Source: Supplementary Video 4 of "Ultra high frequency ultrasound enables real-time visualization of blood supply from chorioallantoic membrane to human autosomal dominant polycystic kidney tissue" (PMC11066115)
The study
The authors graft human kidney tissue with microcysts, from patients with autosomal dominant polycystic kidney disease (ADPKD), onto the chorioallantoic membrane (CAM) of living chicken embryos in the egg, and test whether ultra high frequency ultrasound can monitor the graft's blood supply.

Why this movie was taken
It is one of a daily series over 7 days; this one is 3 days after grafting (label "Day 3"). Left: grey B-mode ultrasound, 71 MHz, no contrast agent or Doppler, resolution about 30 µm. Moving speckle can reflect moving nucleated chicken red cells. Right: "virtual angiography", the running average of absolute differences between successive frames, calculated within the green box; brighter means more change, ideally from blood flow, though other movement can contribute. Later overlays are the authors' annotations, not signal: red, larger CAM vessels; cyan ("blue" in the legend), microvessels. The scale at right is depth in mm. Source clips lasted 6 s; the frame interval and playback speed are not stated.

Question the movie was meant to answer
Is there detectable blood flow in the graft and the CAM at this stage, and where?

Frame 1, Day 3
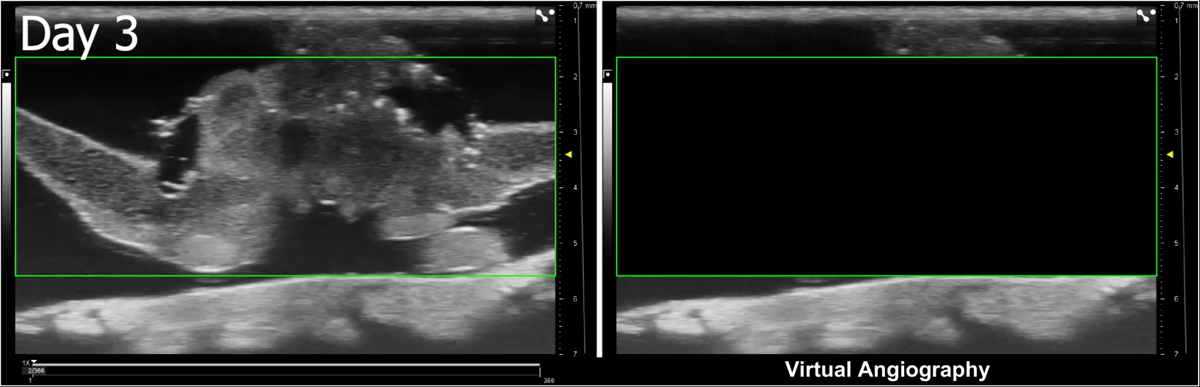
The graft, a piece of human ADPKD kidney carrying microcysts, has spent three days on the CAM, the chick embryo's respiratory membrane. The embryo's heart drives blood through CAM arteries into a dense capillary plexus for gas exchange, and veins return it. A graft cut off from its human circulation first depends on diffusion, which supports tissue only over roughly 100–200 µm, so the core of a millimetre-scale piece needs perfusion. In other CAM grafts, chick vessels grow in or join surviving donor vessels within days; whether either has happened here is what the movie tests.

In this section, the graft is probably the uneven central mass, continuous on both sides with a thick, sloping CAM. Its echo-poor gaps could be cyst lumens or fluid-filled clefts, since still images cannot show an epithelial lining. The rounded, echogenic bodies on the CAM's underside are probably large vessels cut across, because nucleated chick red cells scatter ultrasound strongly. The echo-free space below is probably allantoic fluid, with deeper embryonic or extraembryonic tissue beyond.

The tissue's perfusion is still unknown: the motion map is blank because frame differences have yet to accumulate, so its darkness is not evidence of absent flow.

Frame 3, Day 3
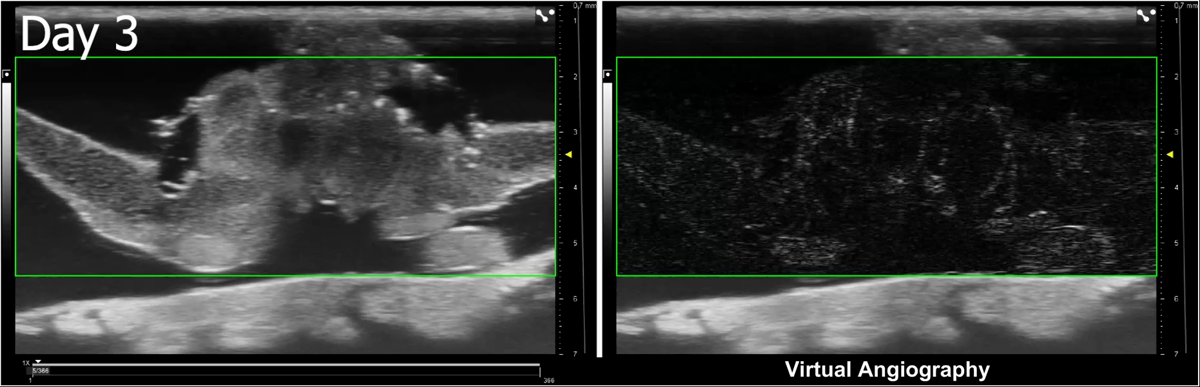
Blood is probably already moving through the large CAM vessels beneath the graft. Change fills the interiors of the rounded, echogenic bodies, while similarly bright CAM beside them stays much quieter, which supports the earlier vessel reading: chick red cells flowing through the section reshuffle the speckle. The bright arc along the top of one body is more likely its wall shifting, perhaps with the pulse.

Within the graft, change is gathering along narrow paths rather than evenly. Steep streaks occupy its raised shoulder, small foci lie near its lower surface, and a curved line borders a quiet core. As the average builds, these paths hold their place while scattered flicker fades, as expected of small perfused vessels. The quiet core could be unperfused tissue, a cyst or flow too slow to register. If the 366 frames span 6 s, only about 0.05 s has passed, less than one heartbeat, so noise and tissue motion remain possible, and the vessels' origin, chick or human, is unknown.

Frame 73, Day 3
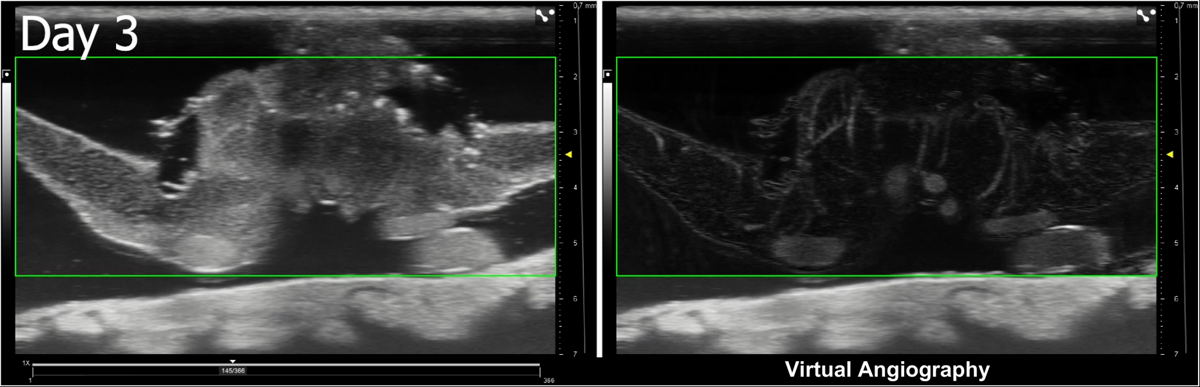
Blood is probably flowing steadily through microvessels in the tissue mass, and the chick's heartbeat probably shows in the tissue below. The fine paths emerge early and hold their position while random flicker averages out. Meanwhile the deeper tissue rocks about every 21 grey frames; if the clip spans 6 s, that is about 0.35 s, or 170 per minute, and more than 2 s or about six cycles pass here. Chick hearts average about 220 per minute by day 10 (PMC6891743), so a somewhat slow heartbeat is the likeliest driver. The CAM and mass rock in the same rhythm by only about 20 µm, and the paths stand out even when this shared motion is discounted.

The small foci near the lower surface now resolve into three rounded, evenly filled bodies, probably vessels cut across. Two steep, narrow paths run up from near them, while branching paths fill the raised shoulder and a curved one runs down the opposite side. CAM vessels may therefore supply or drain the mass, but direction, connections and the chick–human boundary remain unresolved.

The large vessel's rim outshines its lumen because the whole vessel bobs with each beat by roughly 40–50 µm; its diameter hardly changes. The quiet core persists, and its grey texture makes one large fluid-filled cyst less likely; it may be poorly perfused or hold capillaries too small or slow to detect.

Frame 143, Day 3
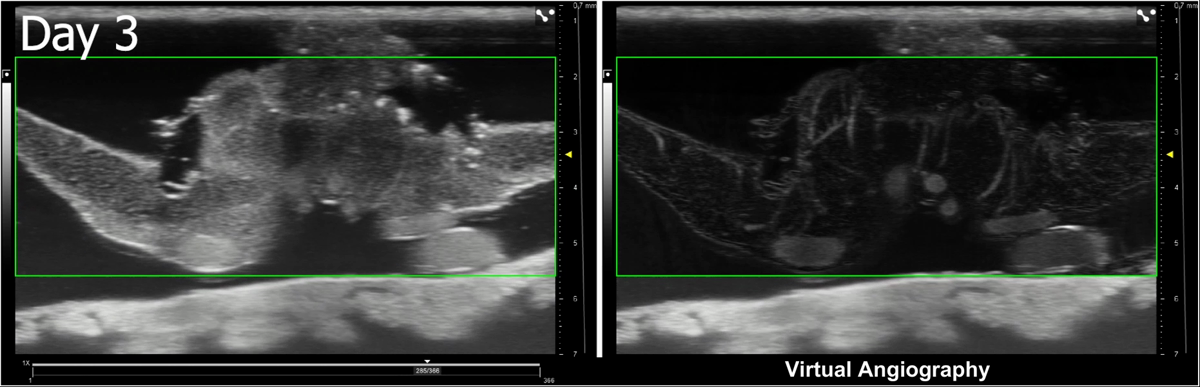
Blood probably keeps moving through the same microvessels at a fairly constant average rate; no new path opens and none shuts down. The branching paths in the raised shoulder, the two steep ones above the lower surface and the curved one opposite keep their positions and similar brightness. Had flow stopped, continued averaging would have dimmed them. That suggests sustained perfusion over roughly another 2 s, if the clip spans 6 s. Because averaging smooths out each heartbeat, it cannot separate arteries from veins.

The large CAM vessels also stay filled with change, as expected of red cells still passing through. The deeper tissue beneath the fluid rocks through six or seven more cycles at the same rhythm, so the chick's heart probably beats regularly throughout. The CAM and graft share that rhythm but travel only about a quarter to a third as far sideways. The discrete paths show far more change than the tissue flanking them even when this shared motion is discounted, so whole-tissue motion is a poor explanation for them.

The core remains quiet. Capillaries narrower than the roughly 30 µm resolution could still supply it, so its perfusion remains unknown.

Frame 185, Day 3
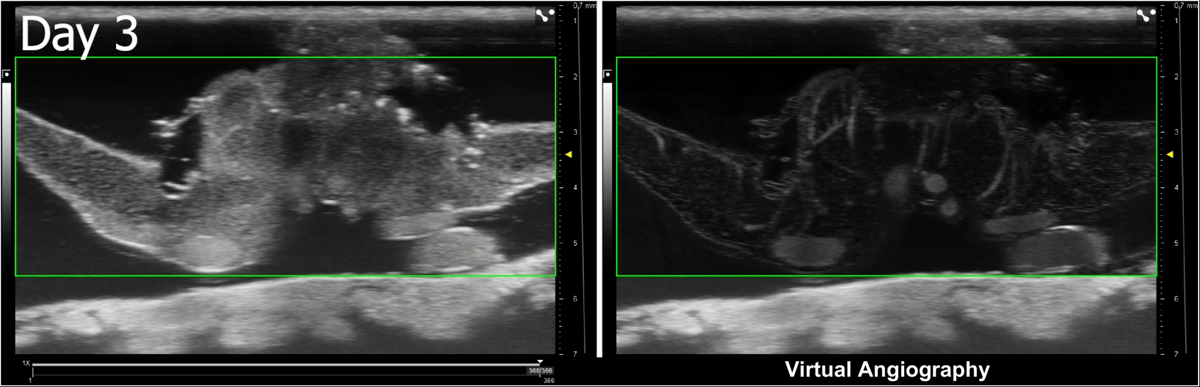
Nothing visibly changes in the circulation: the CAM vessels and the fine branching paths in the mass keep their positions and approximate brightness to the end of the clip. In a cumulative average, these last 81 of 366 frames carry only about a fifth of the weight, so the map alone could hide a pause. The grey clip supplies the missing check: speckle along the main paths keeps changing roughly 1.7 to 3.4 times as much as in the tissue beside them, as much as before, with no detectable lull. The deeper tissue also keeps its regular rocking, so the heart probably beats on.

Taken together, the clip supports flow by day 3 in large CAM vessels and probably in microvessels within the mass. A graft has no pump of its own, so any sustained flow inside it would have to be driven by the chick heart through a connection to the CAM. The blood would then be largely chick, even if some vessel walls were human. Whether these paths lie in kidney or in surrounding CAM remains unresolved, and the quiet core still shows no distinct flow, though slow capillary supply is possible.

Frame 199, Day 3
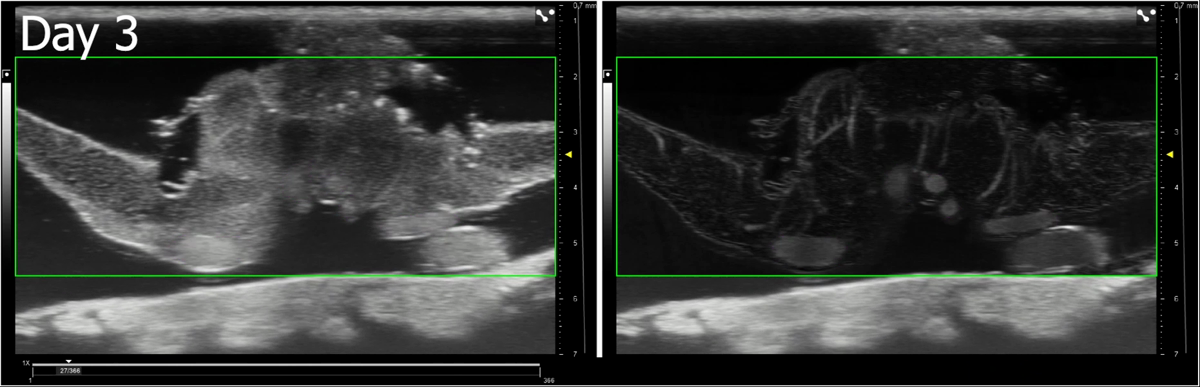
The chick's circulation probably brings large conducting vessels right up to the underside of the tissue mass. The authors' overlay marks five bodies as CAM vessels: the broad one in the sloping CAM, the three near the mass's lower surface and the elongated one beside them, probably cut obliquely. This agrees with the earlier reading of those three. At roughly 0.3–0.6 mm across their short axes, they are arteries or collecting veins rather than exchange capillaries, so delivering oxygen to the graft would depend on finer branches. The narrow paths just above are candidates, but no join is resolved.

The grey clip has restarted while the motion map stays at its finished average, so this is the same blood flow seen again, not new evidence that it continued.

The authors leave the rimmed body unmarked, but it still behaves like a blood-filled vessel. Its inner speckle is largely replaced within about 0.07 s, if the clip spans 6 s, while the deeper tissue it rests on carries most of its speckle along intact as it rocks. The body could lie outside the CAM, which would explain the missing label.

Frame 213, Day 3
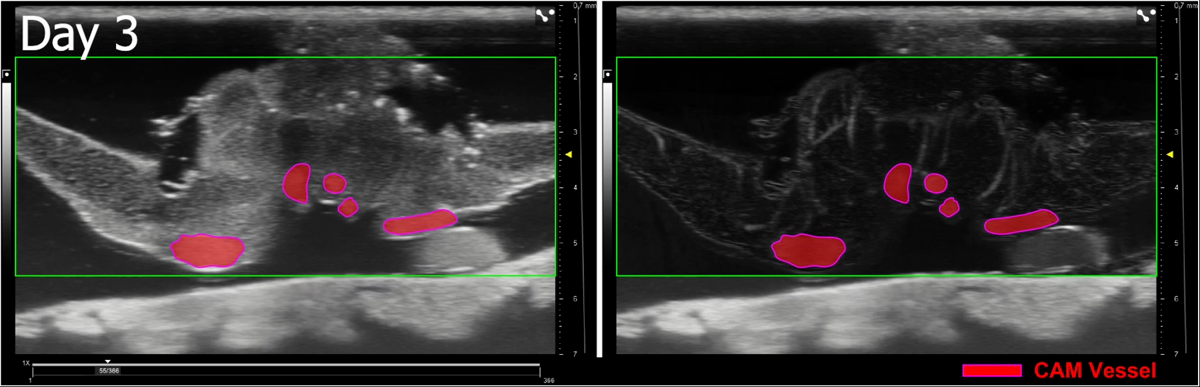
The chick's large CAM vessels show no visible change: the same five return under the authors' marking, in the same places. While the marking was lifted, blood-like motion filled all five outlines, so the annotation follows that signal. The two small round vessels below the mass show the most change and the larger one beside them less. This need not mean slower flow, because the motion signal also depends on echo strength, overlying tissue and angle.

In the grey replay the deeper tissue rocks through a little more than one cycle, probably one heartbeat, and the unmarked rimmed body bobs with it by about 45 µm. The CAM shares the rhythm with a smaller sway that leaves the marked vessels in their outlines.

The short axes of these vessels mark them as conducting vessels rather than capillaries, and the long outlines of the broad and elongated ones may partly reflect oblique cuts. Their link to the graft's finer paths remains unresolved.

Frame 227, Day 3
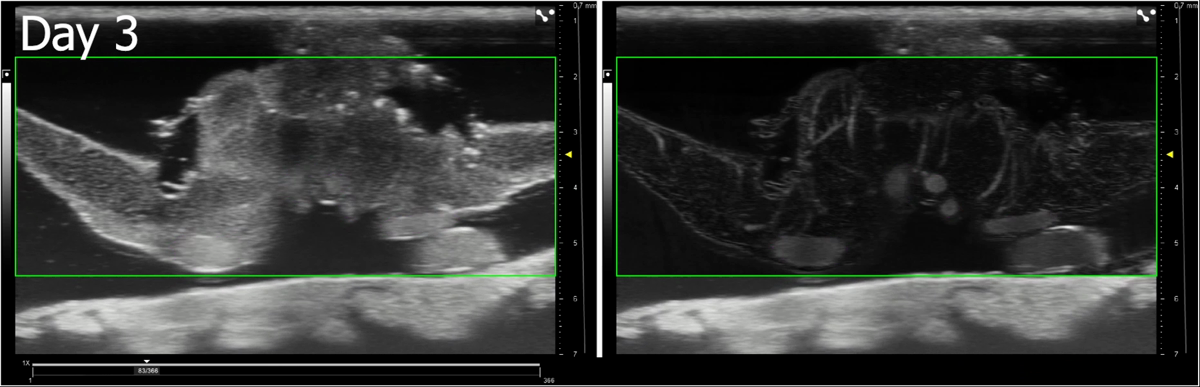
Nothing visibly changes in the chick's circulation here. The authors' marking lifts again over a finished motion map, so the five CAM vessels can be compared but nothing new is learned about their flow over time. All five have change spread through the lumen rather than only along the wall, which suits red cells passing through.

One of the steep, narrow paths in the mass ends just above the gap between the crescent-shaped vessel and the upper round one. A fine branch leaving either vessel, or draining into it, would look like this and would be a short route for chick blood into the tissue. A few small foci bridge the path's end toward the upper round vessel, which makes that join the likelier one, though a vessel crossing out of this section could also end there.

The unmarked rimmed body also shows change throughout its interior, at about the level of the marked broad and elongated vessels, so it probably carries blood too. Its brighter edge has a separate cause: the whole body bobs with the pulse.

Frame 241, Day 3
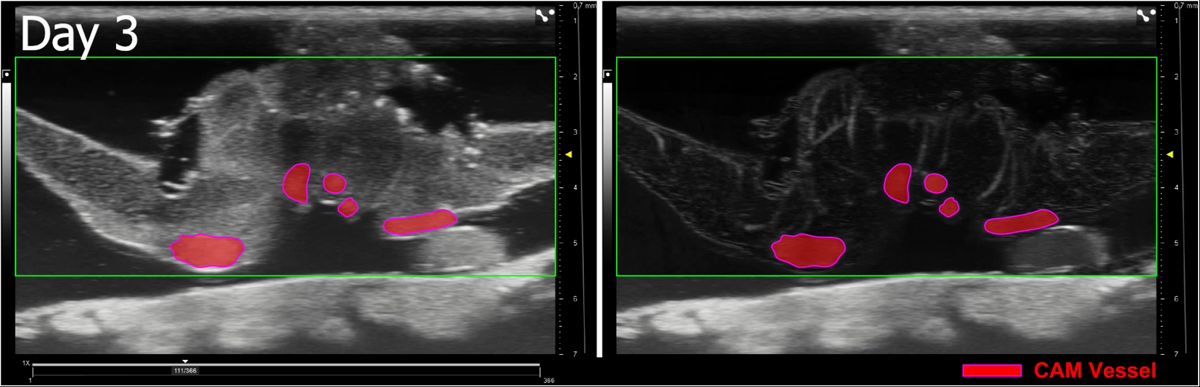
The chick's circulation shows no visible change. The grey clip replays about 28 frames, roughly half a second if the clip spans 6 s, and the authors' marking returns over the same five CAM vessels on an already finished motion map. None of them visibly changes position or calibre, so this adds no new evidence about flow over time.

The marking does bear on where chick tissue ends. If the three vessels at the mass's lower surface belong to the CAM, then some CAM tissue must lie at that level, and the lowest part of the mass is probably membrane rather than kidney. The steep paths just above could therefore run through CAM stroma before reaching any graft, and flow in them alone would not prove that kidney is perfused. The short parallel lines between the two round vessels stay unmarked; they are more likely shifting tissue interfaces than a blood-filled lumen.

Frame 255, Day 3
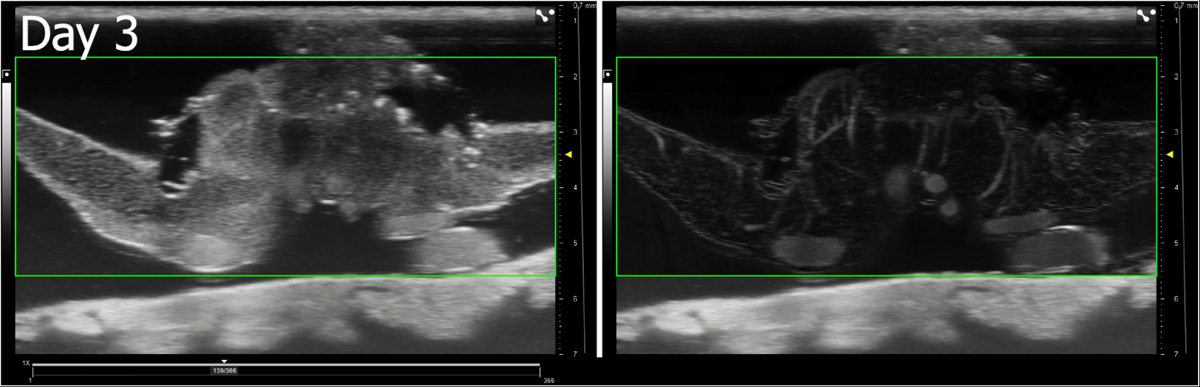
The chick's heart is probably still beating, and its pulse reaches the tissue beneath the fluid. In the grey replay, this deeper tissue shifts, returns and shifts again, repeating the rhythm of the first pass at about 21 grey frames per cycle. If 366 frames span 6 s, that is about 0.35 s, or roughly 170 per minute. Chick hearts average 206–231 per minute from days 10 to 19, and embryo movements are typically slower than one per second (PMC6891743), so a heartbeat, perhaps slowed by cooling of the opened egg, fits best.

The CAM vessels and the graft sway in the same rhythm, but by only about 20 µm, less than the method's resolution. This can make strong tissue edges flicker, yet the discrete vessel-like paths exceed it, so bulk pulsation still explains them poorly. The unmarked rimmed body rides on the rocking tissue, bobbing by about 35 µm, which produces its bright edge.

The authors' marking lifts over the finished motion map, adding nothing new about flow.

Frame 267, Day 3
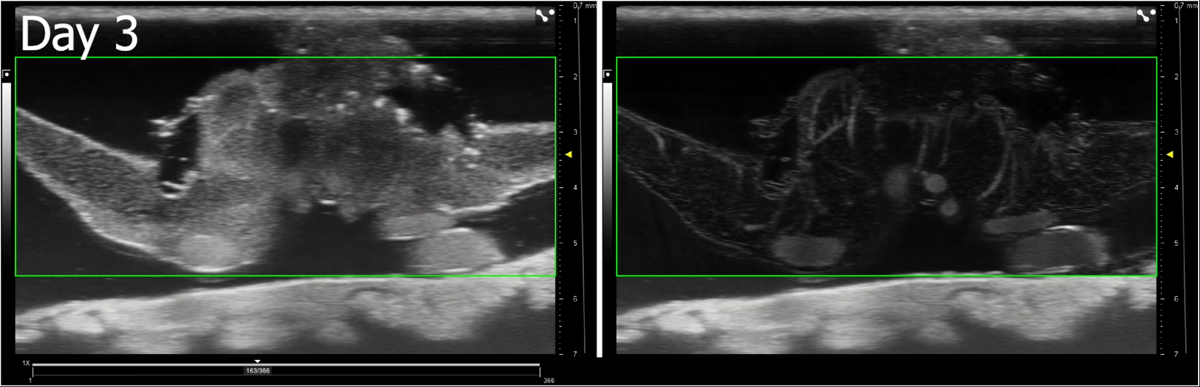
The chick's heart probably keeps driving the circulation. Beneath the fluid, the deeper tissue completes just over one more cycle within these 24 frames, matching the regular rhythm of roughly 21 frames seen before. The CAM and graft sway with it, much less far.

In the grey replay, the small round vessels at the mass's lower surface flicker from frame to frame but show no lasting change in echo strength; they stay brighter than the tissue above them throughout. Such flicker fits red cells and their clusters passing through the section, and it does not follow the heartbeat clearly enough to call it pulsatile.

The unmarked rimmed body bobs by about 30–35 µm with the deeper tissue, almost without changing thickness, while its internal speckle is replaced much faster than that tissue's. Being nudged explains the bright edge but not the interior, so the body probably carries blood.

The finished motion map adds nothing new about graft perfusion.

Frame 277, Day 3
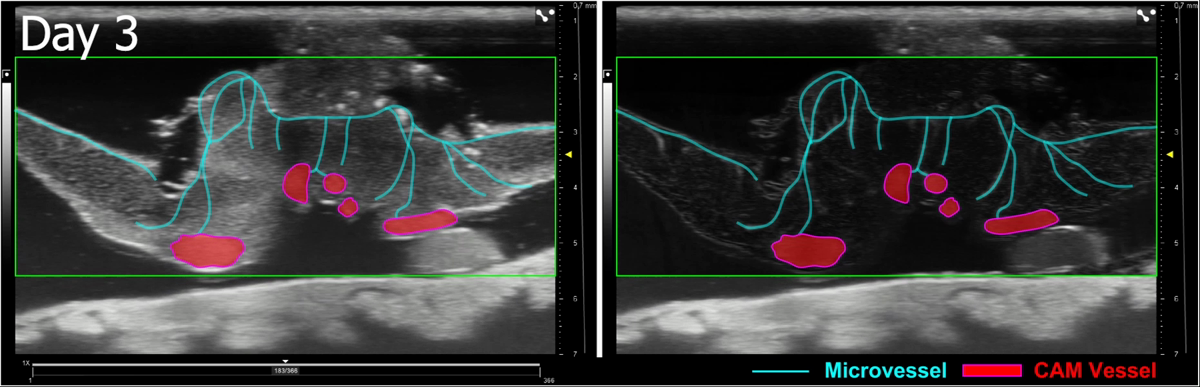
The chick's large vessels probably supply or drain a fine network spread along the upper side of the CAM. The authors now trace it: steep microvessels rise from the broad and elongated vessels, and one forks to the crescent-shaped and upper round vessels, as I suspected. These joins are faint in the motion map, so they are partly inference. Known CAM anatomy matches, with large vessels in the stroma linked by short branches to a superficial plexus.

The traced line along the CAM surface on one side continues beneath the darker, granular tissue on top, which may mark the CAM–graft boundary. No traced vessel enters that cap; it shows little patterned motion, and its top lies outside the analysed box. Chick blood may therefore reach the graft's underside without yet perfusing it detectably.

One correction: I treated the whole mass as probable graft, but much of its lower, vessel-bearing part is probably thickened CAM.

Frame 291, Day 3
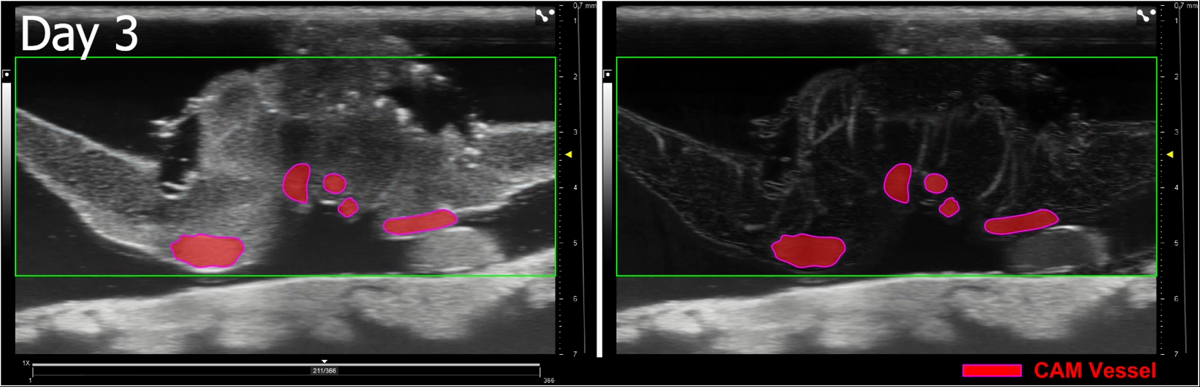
The chick's circulation shows no visible change, but with the microvessel tracing lifted, its proposed routes can be compared with the motion signal itself. The steep paths in the raised shoulder and the curved ones opposite are distinct, so blood flow there is well supported. The path toward the crescent-shaped and upper round vessels continues as a few small foci near the traced fork, clearest on the limb to the upper round vessel, which modestly strengthens that connection. The last stretch to the broad vessel is much weaker and remains largely inference.

Beneath the granular cap, the signal along the CAM surface is dim but forms a nearly continuous band, and it remains when the shared sway of the tissue is discounted. A shifting boundary therefore explains it less well than blood. The CAM's capillary plexus is known to lie flat against the surface epithelium (PMC6303259), which would look like a line when cut edge-on, so this may be that sheet rather than one long vessel. Small spots and a ring just above the band coincide with strong echoes, where slight jitter could produce signal, so they are weak evidence that the graft is perfused.

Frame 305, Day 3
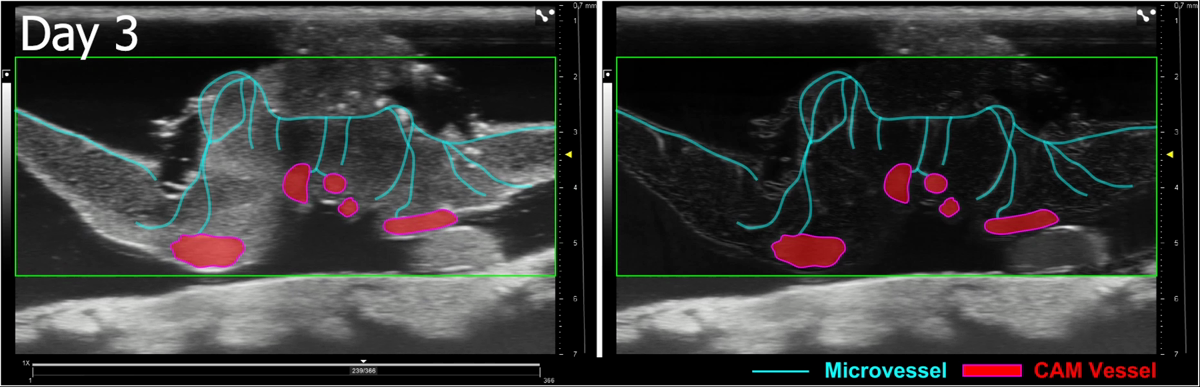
The chick's circulation shows no visible change; the microvessel tracing returns over the same finished motion map. It does raise a question about how the fork above the crescent-shaped and upper round vessels could work. If one were an artery and the other a vein, blood could short-circuit between them without reaching the surface plexus, so both are more likely the same type, loops of one vessel, or only one join is real. I earlier said the tracing matched my suspicion, but I had proposed a branch to either vessel, not both.

Several other traced branches stop short of any large vessel, probably because they leave the section or their signal falls below detection rather than ending blindly.

The steep branches lie mainly beneath and beside the granular cap, whereas the CAM sloping away on the shoulder side has only a surface line. In other CAM assays, grafts can attract host vessels, but one section on one day cannot separate new growth from existing anatomy or tissue folding.

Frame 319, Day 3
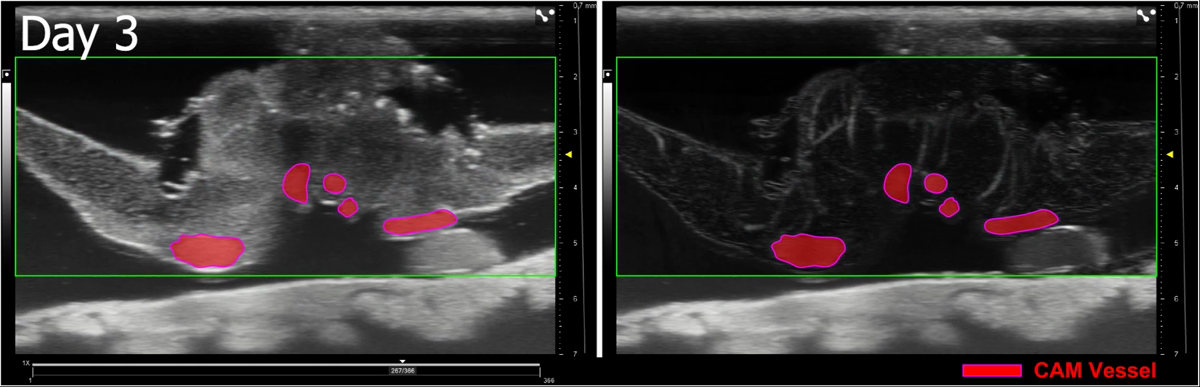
The chick's circulation shows no visible change, because the motion map is already finished; removing the microvessel tracing only exposes its signal again. The exposed paths show how far apart the detectable vessels lie. The two steep ones above the round vessels are roughly 0.4 mm apart, if width and depth share the same scale, and appear about 0.1 mm wide, although blur and slight movement may broaden them. They are more likely small arterioles or venules than single capillaries, which are about ten times narrower.

The tissue between the raised shoulder and the crescent-shaped vessel looks quiet over more than a millimetre, but it is not empty. One faint, straight oblique path, at least 0.6 mm long and left untraced by the authors, crosses its upper part. It shows about 1.7 times the change of its flanks and follows no obvious tissue edge, so it may be a small vessel. Below it, much of the tissue still lies too far from any visible path for diffusion alone; capillaries below detection may supply it, or it may be hypoxic, and this method cannot tell which.

In the grey replay, the deeper tissue goes through a little more than one cycle of its regular rocking.

